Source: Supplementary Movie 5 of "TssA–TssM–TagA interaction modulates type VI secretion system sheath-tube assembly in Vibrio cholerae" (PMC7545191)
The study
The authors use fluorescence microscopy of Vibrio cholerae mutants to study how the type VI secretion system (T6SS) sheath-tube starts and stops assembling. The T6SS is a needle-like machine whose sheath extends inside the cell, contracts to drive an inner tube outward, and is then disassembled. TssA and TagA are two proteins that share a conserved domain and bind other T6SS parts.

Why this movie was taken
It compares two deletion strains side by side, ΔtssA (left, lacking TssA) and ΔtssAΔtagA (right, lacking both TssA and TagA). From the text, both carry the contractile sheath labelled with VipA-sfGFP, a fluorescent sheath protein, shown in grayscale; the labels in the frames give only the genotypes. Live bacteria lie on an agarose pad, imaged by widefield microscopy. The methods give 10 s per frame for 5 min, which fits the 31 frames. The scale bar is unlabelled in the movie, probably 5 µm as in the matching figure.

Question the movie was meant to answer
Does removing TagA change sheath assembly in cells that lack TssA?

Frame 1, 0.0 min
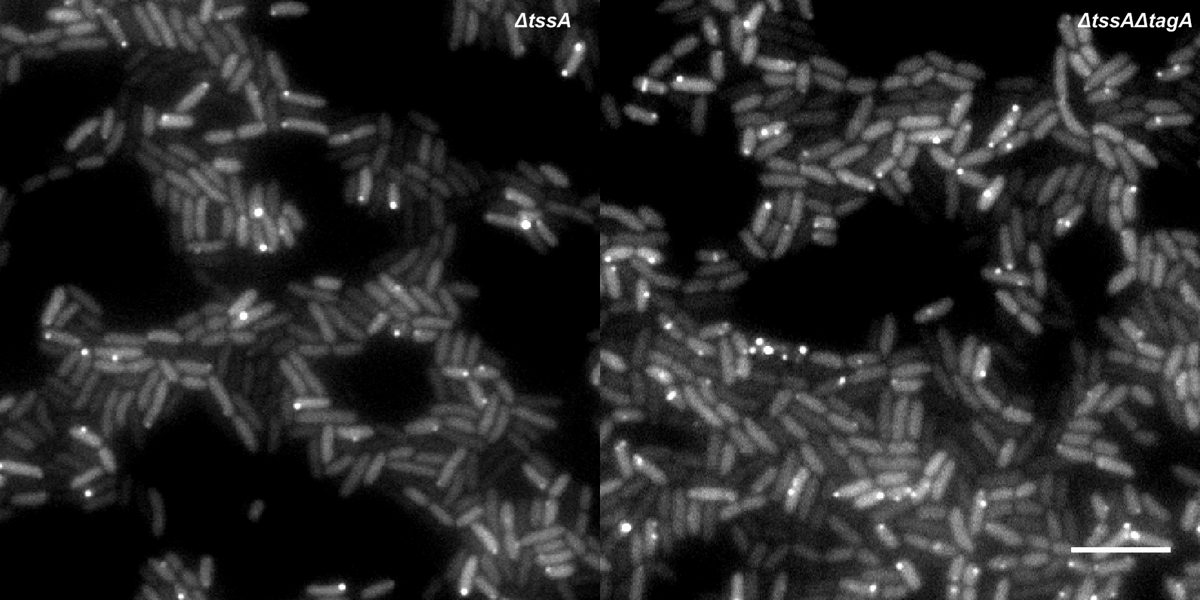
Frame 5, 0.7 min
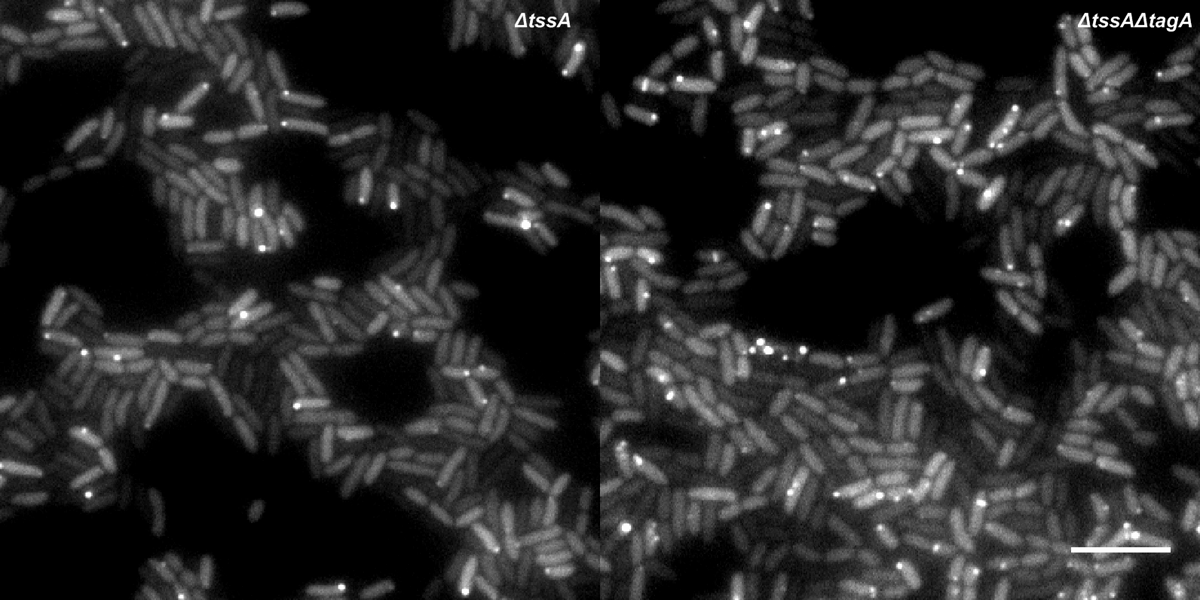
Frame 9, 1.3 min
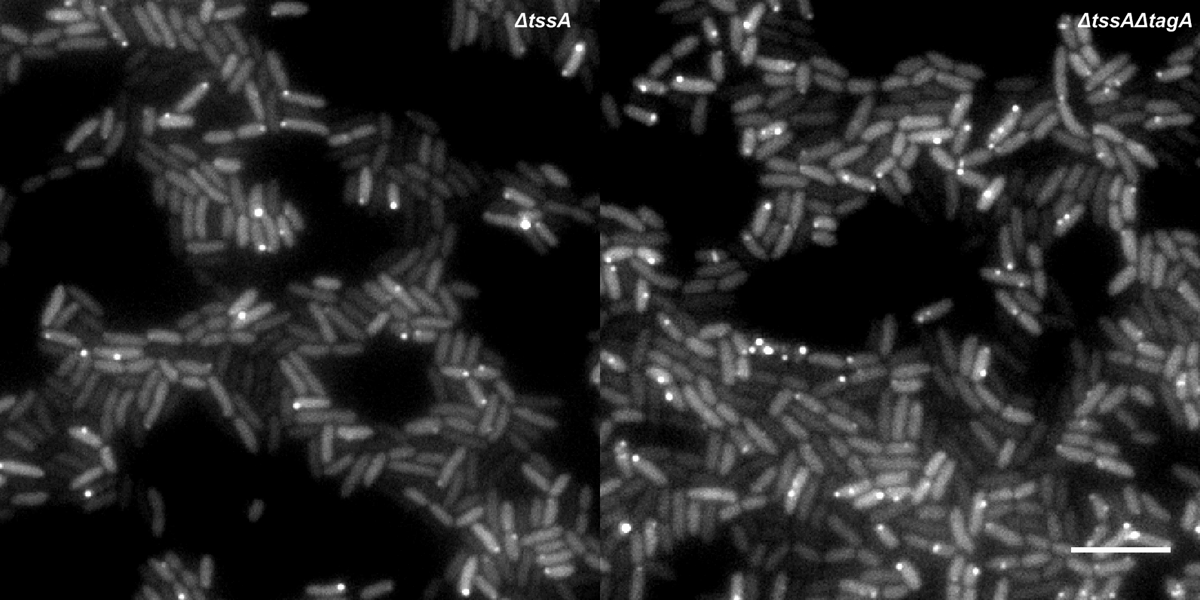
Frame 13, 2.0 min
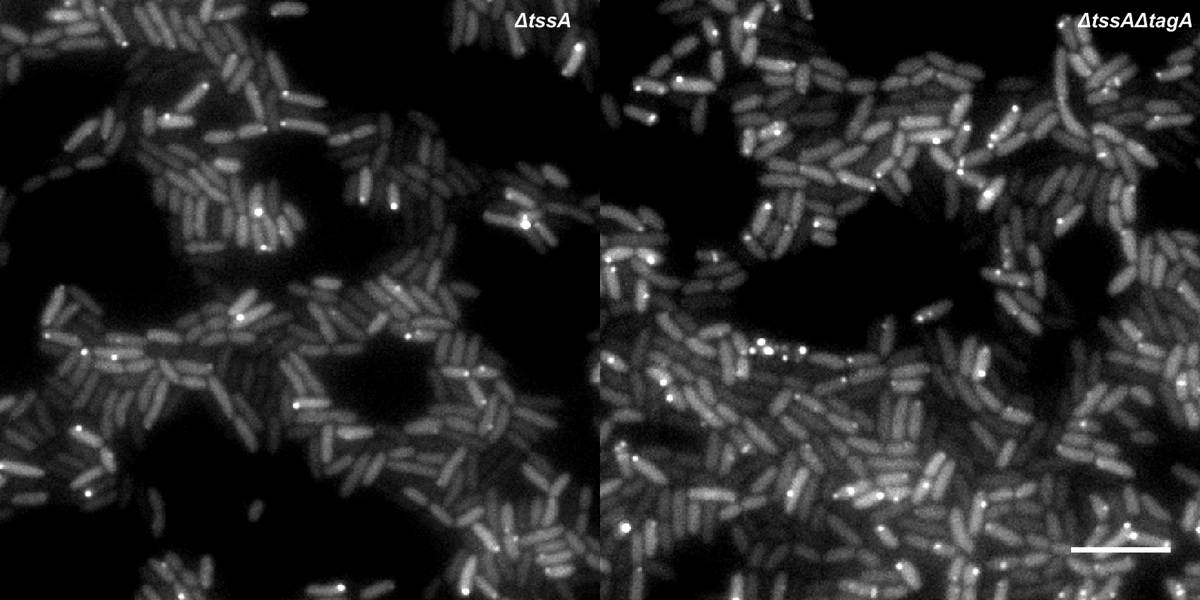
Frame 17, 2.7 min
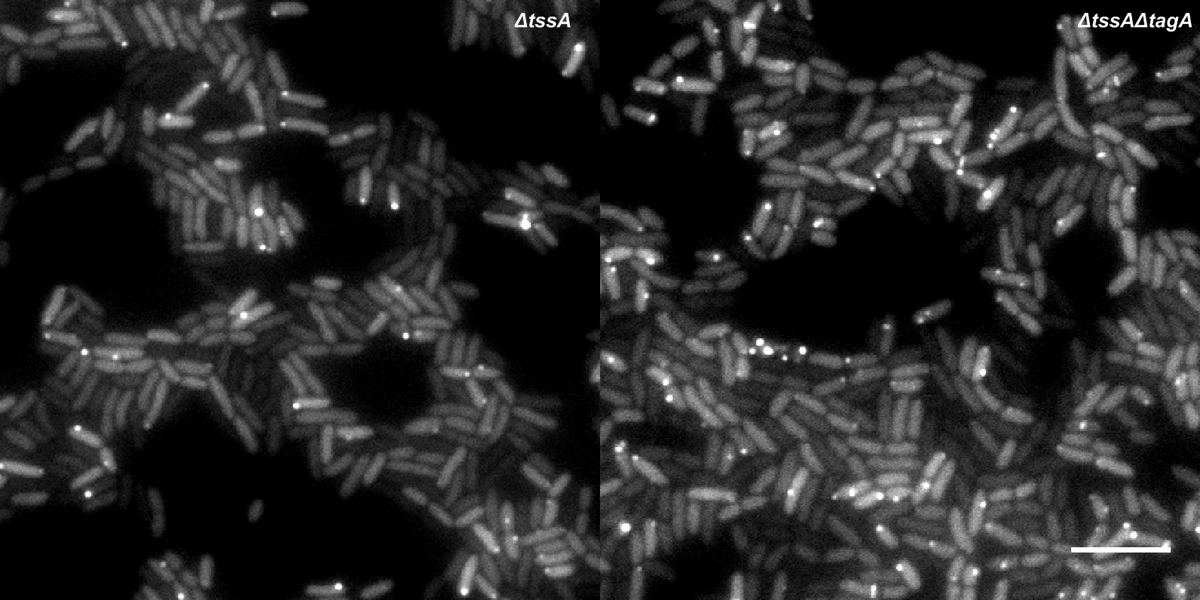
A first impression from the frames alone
Sheaths stop at the cell width and stay extended although TagA is absent. Seen: one bar holds about 0.7 µm for 40 s, another spans its cell for well over a minute before shortening, and a third stays near 0.75-0.8 µm for about the last minute. Established: TagA is thought to stop extension at the far membrane and help keep the sheath extended. Inference: another brake must work here. Physical resistance at the far envelope may stall a slowly growing end, or the trigger for contraction may be weak when growth is slow. Bending or breaking of sheaths that push on past the membrane is not evident.

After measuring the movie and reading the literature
Some sheaths hold at cell width without TagA
In cholera bacteria lacking both the protein that speeds growth of a toxin-firing tube and the protein thought to stop it, four of the seven tubes measured held at about the cell's width for at least 40 to 90 seconds, but what holds them, and whether losing the first protein matters, was not tested.

The decisive tests are missing: there is no membrane marker, depth, fast imaging or photobleaching, and my matched overshoot comparison with ΔtagA was contaminated and its rerun failed. What follows is a description of a few sheaths in one field.

The V. cholerae sheath normally grows across the cell, where TagA is thought to stop and hold it. Without TagA alone, sheaths often overshoot, bend and do not stay extended (Schneider 2019). The reader claimed that in ΔtssAΔtagA cells they stop and stay extended.

All three bars the reader named do hold. Of seven bars fitted after background subtraction, four hold near cell width: A for at least 40 s, D for 90 s, E for 80 s and C for its last 60 s. G also holds but is saturated, B does not hold and F is still growing. These were picked by eye; an unselected detector gives 5 of 9 non-edge tracks holding at least four frames. A, D and E then shorten to 0.55-0.58 of their length, so they were extended sheaths. Drift and repeated frames do not explain this.

Growth slows strongly but perhaps not fully. Continued growth would have added about 0.26 µm to D and 0.35 µm to C. D nevertheless gained 0.03-0.07 µm and 13-22% in signal and may have tilted slightly; C slowed gradually. E is the cleanest, flat in length and signal. Bar ends match the cytosol for C and E, exceed it for A and D, and fall short for B, which may have contracted before arriving.

The cause is untested. A slow tip without TssA stalling at the wall is the simplest reading (about 45%): ΔtssA sheaths are slow, and Schneider proposes that removing TssA stabilises an extended sheath and that slow growth may explain straight, stable Pseudomonas H2 sheaths lacking TagA. Against it, ΔtagA cells, which have TssA, also show holds by the same detector (65 of 192 tracks, edge tracks included), and the source reports wild-type-like sheaths there. An active brake is not required, and a weak contraction trigger is not shown, since wild-type sheaths wait 50 s on average and up to 220 s.

Similar holding bars appear in related strains in 2 of 4 opened movies; none repeats the genotype. The source counts double-mutant sheaths but does not plot length or dwell, and its lateral versus pole-to-pole plot omits this strain. I found no paper that reports these values. What remains new is small: hold times for a few double-mutant sheaths, a new case of a known kind.

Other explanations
1. TagA-independent stopping that occurs in many V. cholerae sheaths whether or not TssA is present. For: the source says ΔtagA forms wild-type-like as well as pole-to-pole sheaths, and ΔtagA tracks have median maximum 0.83 µm with 65/192 holding. Against: Schneider says ΔtagA sheaths do not stay extended; my counts include edge tracks and merged foci. About 20%.
2. Slow growth continues, with the end sliding, tilting or leaving focus. For: D's flux and angle, C's gradual slowing, A and D longer than the apparent cytosol. Against: E flat in length and flux; continued growth would add 0.26 µm (D) and 0.35 µm (C). About 20%.
3. A dedicated active brake, the reader's inference. Schneider leaves a TagA-independent mechanism open for Pseudomonas H2; nothing here shows one. About 10%.
4. Subunit exhaustion or an imaging artefact. Saturation may affect G; drift and repeated frames are excluded. About 5%.
A weak contraction trigger is not shown: wild-type anchored time averages 50 s and reaches 220 s.

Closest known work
Nearest: PMC6745524 (opened in passages and sections, Schneider 2019). Same: sheath stop and hold without TagA (Pseudomonas H2), attributed to a TagA-independent mechanism or slow growth; slow ΔtssA growth; TssA removal proposed to stabilise an extended sheath. Differs: V. cholerae ΔtagA there overshoots and does not stay extended, and no V. cholerae tssA tagA double mutant appears in the parts I read.
PMC7896307 (opened in passages): TagA anchoring versus TagB/TagJ; H2 residence over 10 min.
PMC5511345 (opened in passages): V. cholerae sheath length follows cell diameter with both proteins present.
PMC6450956 (abstract only): EAEC TssA links the distal end to the envelope.
PMC7545191 (source, opened).
Left as new: only lengths and hold times of a few sheaths in the double mutant.

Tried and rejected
Bar B was first taken for the reader's second bar; D fits the stated frames. Raw FWHM fails once a bar fades. A single-frame detector measured whole cells and was discarded. A time-subtracted detector recovered the known bars A, C, D, E and F but not B or G; no non-edge double-mutant track exceeded 0.9 µm (0 of 9), while edge tracks contaminate every panel: above 1.2 µm, ΔtagA 35/192, parental 11/124, double mutant 7/21, all 7 at the edge. The border-excluded rerun crashed. If the true ΔtagA rate were 18%, seeing 0 of 9 would still happen about one time in six, so absence of overshoot is not established. Bar H (x361,y161) was seen but not fitted; the detector gave it no hold (1 frame).

